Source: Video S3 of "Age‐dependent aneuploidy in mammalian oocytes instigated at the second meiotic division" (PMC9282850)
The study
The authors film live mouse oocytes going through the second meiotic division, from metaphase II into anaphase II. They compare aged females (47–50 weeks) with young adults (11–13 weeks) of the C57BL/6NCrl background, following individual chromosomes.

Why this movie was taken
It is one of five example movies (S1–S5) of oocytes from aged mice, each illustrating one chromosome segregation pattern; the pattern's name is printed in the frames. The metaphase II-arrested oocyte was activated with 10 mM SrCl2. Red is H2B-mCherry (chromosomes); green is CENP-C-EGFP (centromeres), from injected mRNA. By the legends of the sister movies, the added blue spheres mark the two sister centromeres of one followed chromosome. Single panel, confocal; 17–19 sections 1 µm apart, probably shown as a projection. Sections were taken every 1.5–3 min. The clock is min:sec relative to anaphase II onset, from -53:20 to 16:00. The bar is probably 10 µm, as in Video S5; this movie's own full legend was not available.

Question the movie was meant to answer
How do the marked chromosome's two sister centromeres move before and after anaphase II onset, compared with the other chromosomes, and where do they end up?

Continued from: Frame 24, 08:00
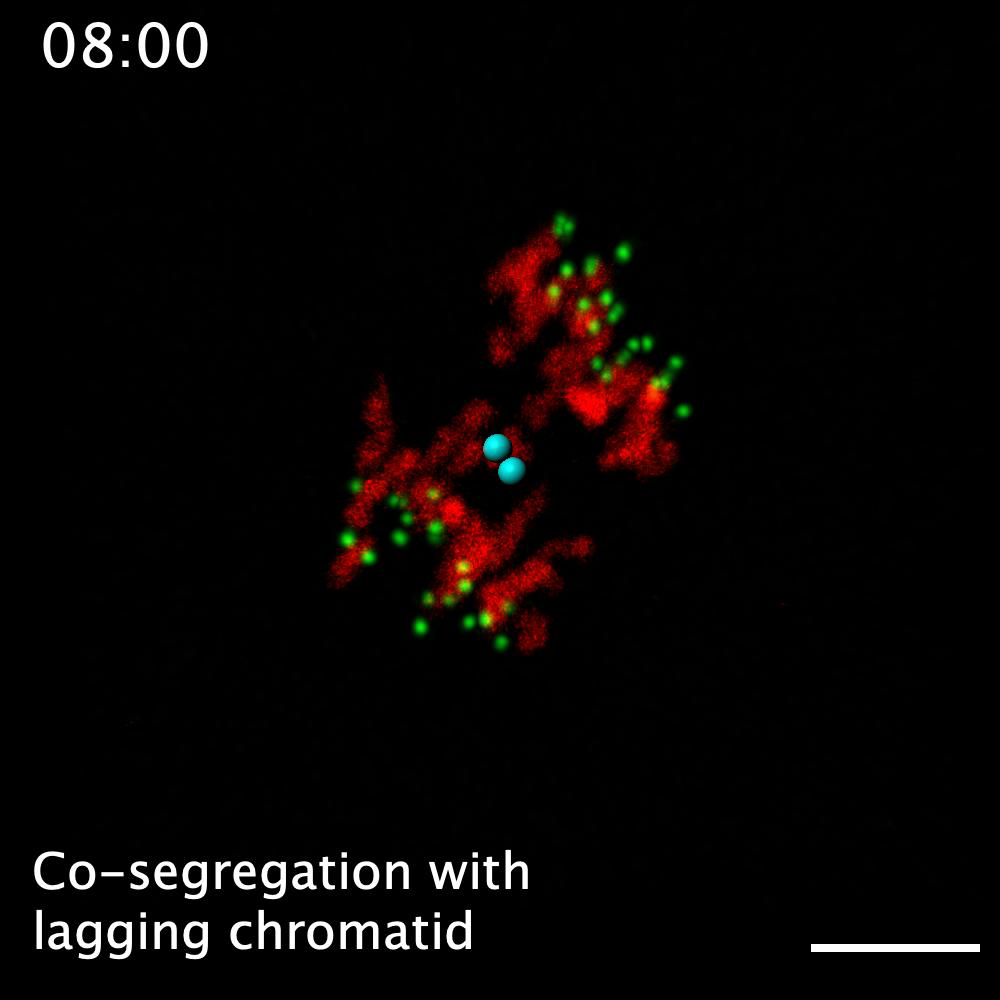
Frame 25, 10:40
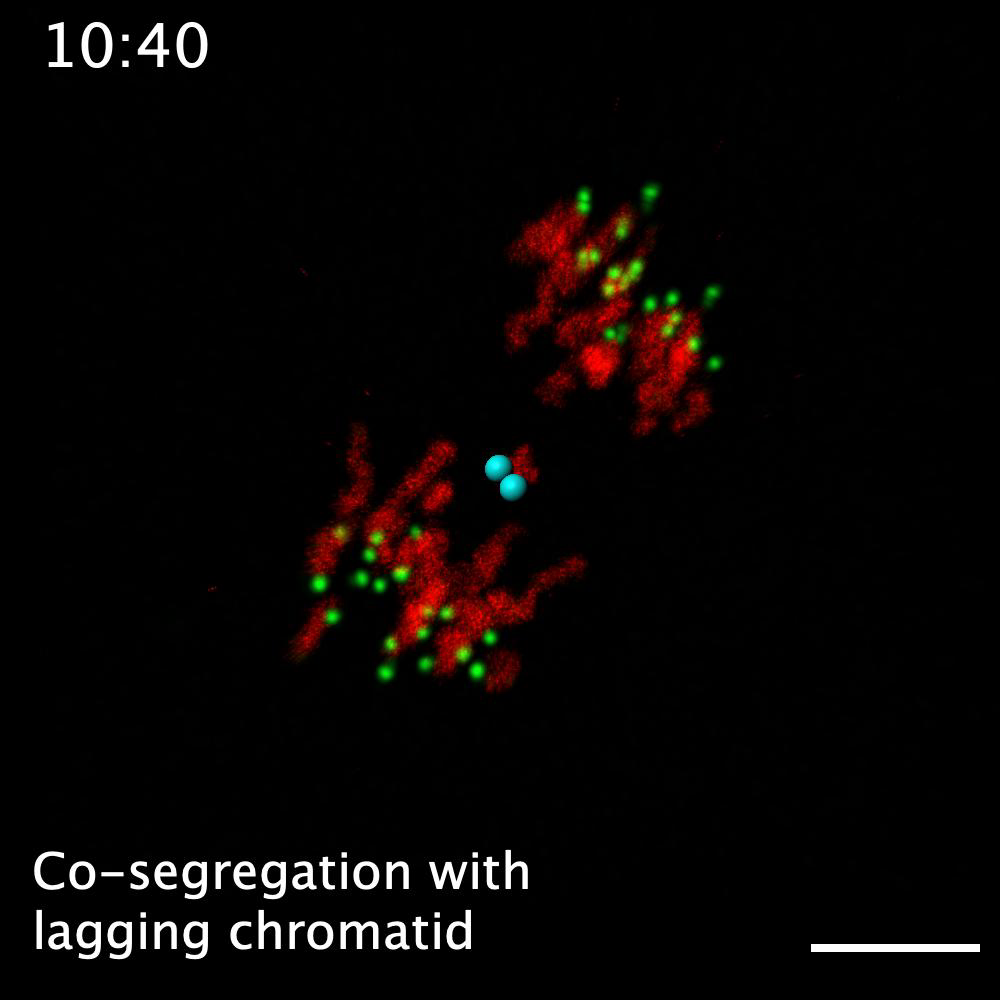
The oocyte keeps pulling its two chromatid sets apart in anaphase II, though more slowly. The CENP-C groups go from about 18 to 23–24 µm apart, or roughly 1.1 µm/min per set, and arms withdraw from the midzone, leaving the followed chromosome isolated. The arm that had reached it from the nearer set has pulled away, so a physical connection there is unlikely.

The followed sisters shift together by about 1 µm, with some 0.7 µm of that toward the pole they were already nearer. Their set outruns them, so the lag grows. Their spacing stays around 1.4–1.6 µm, still mostly across the spindle axis, so neither is heading for the opposite pole. Their small visible patch of H2B lies behind them, toward the farther set, as expected if centromeres lead and arms trail.

This is the first hint of co-segregation. A merotelic attachment with slightly unequal pulls would fit, as would weak attachment of both kinetochores to one pole, but the shift is small and microtubules are unlabelled.

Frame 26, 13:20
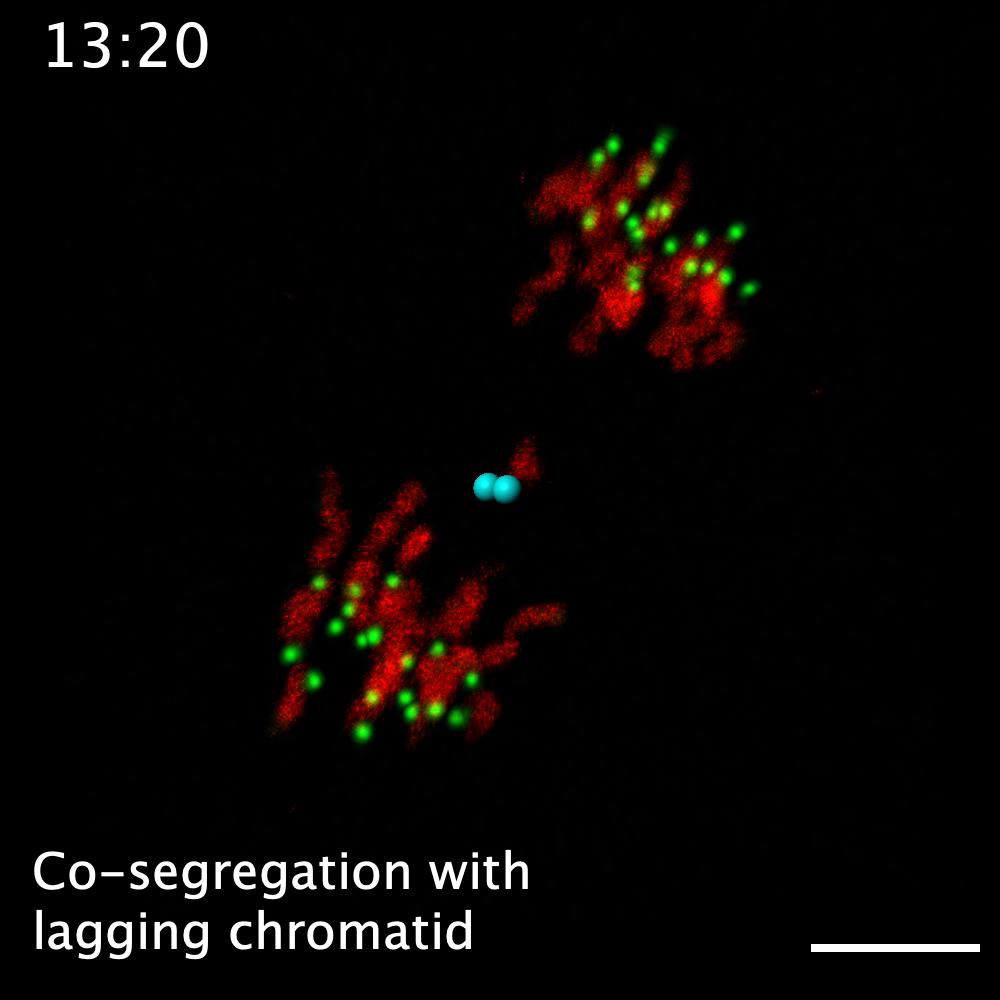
The oocyte carries its two chromatid sets still farther apart, and the followed sisters go slowly in the same direction. The CENP-C groups separate from about 24 to 30 µm, roughly 1.3 µm/min per set, so the slowing noted at 10:40 was not the start of a steady decline. Spindle elongation probably contributes, but the spindle is unlabelled.

The followed pair covers only about 0.8 µm, nearly all of it toward the pole it was already nearer, so its lag behind that set grows by over 2 µm. This second step in the same direction strengthens the case for co-segregation. The H2B patch hardly moves as the centromeres draw ahead, which suggests that the kinetochores are being pulled and the arms dragged behind.

The sisters stay about 1.2–1.4 µm apart but swivel by nearly 50°, so neither leads consistently. Merotelic attachment with unequal pulls still fits, as does weak attachment to one pole.

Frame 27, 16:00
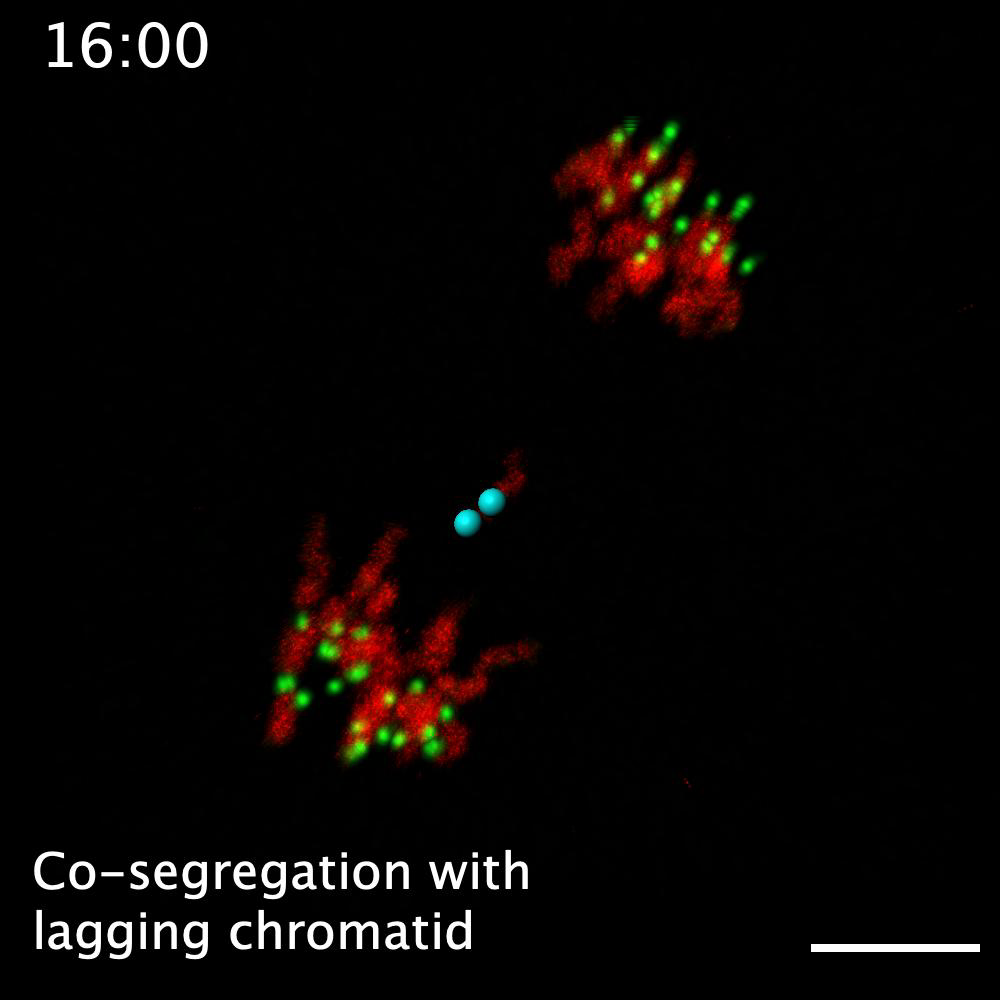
The oocyte's marked sisters now clearly travel to the same pole. The pair moves about 1.8 µm toward the nearer set, more than twice the previous step. Meanwhile the two sets slow to about 0.7 µm/min each and end roughly 34 µm apart, so the pair's lag behind its own set grows by only about 0.5 µm.

The sisters realign almost along the spindle axis, about 1.9 µm apart. The leader advances roughly 2.4 µm, about as far as its set, while the other manages about half that and trails with the faint H2B tail drawn out behind it. The leader's kinetochore may now be pulled mainly to one pole while its sister is held back by a merotelic attachment; residual linkage towing the trailing sister is another possibility.

Co-segregation with lagging is now supported, although the pair is still outside the set, about 12 and 13.5 µm short of its CENP-C group. If both chromatids are included, one product gains a chromatid and the other loses one; which is the egg cannot be told.

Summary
In meiosis II, spindle microtubules pull sister centromeres toward opposite poles while cohesin holds them together. Once APC/C activates separase, cohesin is cut and sisters part. From -53:20 to 00:00, this aged oocyte kept its chromosomes in one shifting, loosely packed mass. Many CENP-C spots faced each other across 2–3 µm, while the followed sisters usually stayed 0.6–1.2 µm apart, apart from a brief stretch to 1.8 µm. They oscillated across the plate and turned together, their axis often 30–45° off the presumed spindle axis after -18:40. They then reversed and moved about 2 µm toward one face by 00:00.

By 05:20 two CENP-C rows had separated by about 10 µm, and they reached 34 µm by 16:00 with arms trailing behind them. The followed sisters made little poleward progress until 08:00, then travelled slowly toward one pole together, faster after 13:20. The recording continues to 32:00: the sisters part to about 4.4 µm at 18:40 and 6.5 µm at 24:00, both still on the same side of the spindle and each trailing its own thin H2B tail, then close on the set. The label fits, and merotelic attachment is a plausible cause, but microtubules and cohesin are unlabelled.

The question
The movie answers most of it. Before anaphase, the sisters stay paired and move together, with less projected spacing than many opposing spots (-21:20, 00:00). In the series' normal-segregation movie (S1) the followed sisters stay about 2.8–3.7 µm apart up to anaphase onset and part at once. Here the pair instead lags between the separating sets (05:20, 10:40), then goes toward one of them, one sister leading (16:00).

Both end with the same set. The leader closes from about 12 to 4 µm from its CENP-C centre and touches its chromatin by 32:00; the trailer is about 2 µm outside that chromatin. Tilt may shorten these last distances, because the other set leaves the imaged volume from 24:00 on. Inclusion of the trailer in that set is therefore likely but not seen. Neighbouring sisters were not individually tracked, and the cause cannot be seen.

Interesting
1. The short spacing and oblique axis before anaphase probably mark a laggard rather than co-segregation itself. Earlier 3D tracking found both traits in laggard-producing chromosomes, most of which still segregated equally (PMC6680117), and the followed pair in movie S2, which lagged but segregated equationally, also narrowed to 0.7–1.5 µm before onset. Confidence is moderate: projection hides depth, but the markers lie at nearly one depth at 00:00. Test whether spacing, angle or cold-stable attachments separate equational from co-segregating laggards in many oocytes.

2. The pair's shift just before 00:00 was toward the side it later travelled to, so its pole bias may predate anaphase. Confidence is low: it followed a reversal, a similar excursion came and went earlier, and the normal pair in S1 was also off-centre at onset. Test whether position at onset predicts the final pole across many lagging pairs.

3. The sisters stayed within about 2 µm until 16:00 while other centromeres parted by more than 30 µm, then came apart by over 6 µm. Tight cohesion was therefore gone by 18:40 at the latest; the trailer's near standstill at 16:00–18:40 suggests that it was held back more strongly than the leader. Whether similar attachments or some residual cohesin or DNA linkage kept them close earlier is a guess. Stain Rec8 and microtubules in oocytes fixed before and after such a split, or cleave TEV-sensitive Rec8 at onset and see whether the sisters part sooner.

